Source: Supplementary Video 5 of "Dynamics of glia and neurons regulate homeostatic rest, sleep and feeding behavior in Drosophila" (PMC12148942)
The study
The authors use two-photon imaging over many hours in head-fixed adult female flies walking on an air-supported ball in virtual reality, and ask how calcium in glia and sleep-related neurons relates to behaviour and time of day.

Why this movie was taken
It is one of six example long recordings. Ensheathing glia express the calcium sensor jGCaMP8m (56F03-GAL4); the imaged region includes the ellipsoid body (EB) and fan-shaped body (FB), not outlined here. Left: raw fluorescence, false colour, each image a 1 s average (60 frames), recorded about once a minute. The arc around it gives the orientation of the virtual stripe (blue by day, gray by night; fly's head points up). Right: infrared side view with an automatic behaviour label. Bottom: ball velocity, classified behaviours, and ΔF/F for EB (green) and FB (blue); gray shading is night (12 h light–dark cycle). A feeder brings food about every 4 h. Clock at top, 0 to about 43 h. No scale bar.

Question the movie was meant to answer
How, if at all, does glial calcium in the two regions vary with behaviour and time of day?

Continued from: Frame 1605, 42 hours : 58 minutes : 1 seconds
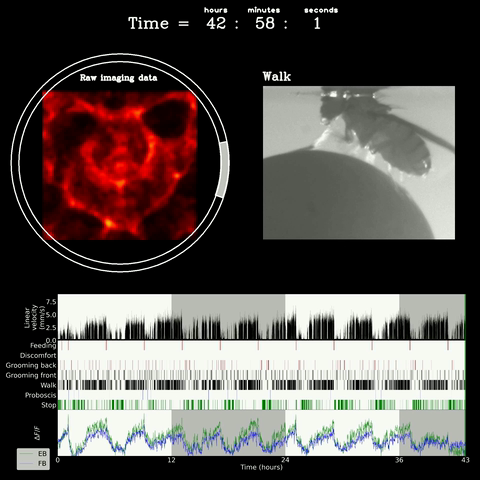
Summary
Ensheathing glia line the borders of the EB, FB and neighbouring neuropils, and their calcium slowly charges and discharges. It rises over one to three hours as the fly walks, then falls over about an hour after each roughly four-hourly meal. Both regions peak near the meals at about 1, 5, 9, 13, 17, 21, 25, 29, 33 and 37 hours. Low states include 2.2, 6.8, 18.1, 22.6 and 38.4 hours. Recharged states include 4.5, 9.0, 20.3 and 24.8 hours. In nine of the eleven post-meal falls, more than half of the drop comes before stops become dense, some 20 to 50 minutes after the meal, although walking is already reduced. Where stops stay sparse, after 9 hours, the later, deeper part of the fall is missing. The last recharge, before the meal near 41 hours, is weak. The sheaths keep their layout, and repeated rebounds exclude bleaching as the cause of the cycle, though raw brightness sinks slowly over the recording. Neural or metabolic load probably builds during waking; a meal-linked signal or reduced walking may start the fall and sustained rest deepen it. The movie shows the cycle, not these mechanisms.

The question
The movie answers this partly. Glial calcium in EB and FB varies together, high in walking-rich hours and low in stop-rich ones. Low calcium during a prolonged stop (6:48:33) and higher calcium during walking in darkness (20:20:20) show the two states. Calcium does not report the current act: front grooming occurs at intermediate (0:00:00), high (24:50:50) and low (22:34:37) levels, and late walking leaves calcium low (42:58:01). The traces show no obvious step at 12, 24 or 36 hours, and full cycles occur in light and darkness, so this fly shows no clear day–night dependence. Regular meals keep rest and satiety entangled, and stops do not prove sleep. A dip near 15 hours, in a stop-rich spell without a meal, suggests that rest alone can lower calcium. A companion recording (fly 1, near 15 to 16.5 hours) shows the same more strongly.

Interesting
First, EB rises above FB near most peaks and nearly rejoins it at troughs. In companion recordings the gap is almost absent early in fly 1 and much larger in fly 4, so sensor level or region choice may set it as much as glial load. EB ends below FB here in the traces, but the displayed sheaths show no matching change, which points to a baseline problem. I am fairly sure of the pattern, unsure of the cause. Expressing a calcium-insensitive fluorophore alongside, and silencing EB neurons, would test this.

Second, the fall seems to have two steps. After most meals, including those near 1, 21 and 25 hours, calcium drops steeply before stops become dense; the meals near 29 and 41 hours are exceptions, with stops starting at once. Gut stretch or nutrients may start the discharge, or the loss of fast walking may do so, and rest then deepens it. In other work, sleep rises transiently after meals (PMC5119887), which would link the two steps. My confidence in the order is good and in the cause low. Shifting meal times, feeding non-nutritive food, or keeping fed flies awake would separate these.

Third, the brightest EB sheath stretch stays put while the virtual stripe moves widely, so glia may pool activity across headings. The fixed pattern is clear, but one-second images half a minute apart could miss brief local signals. Continuous imaging of glia and EB heading neurons during turns would test this.

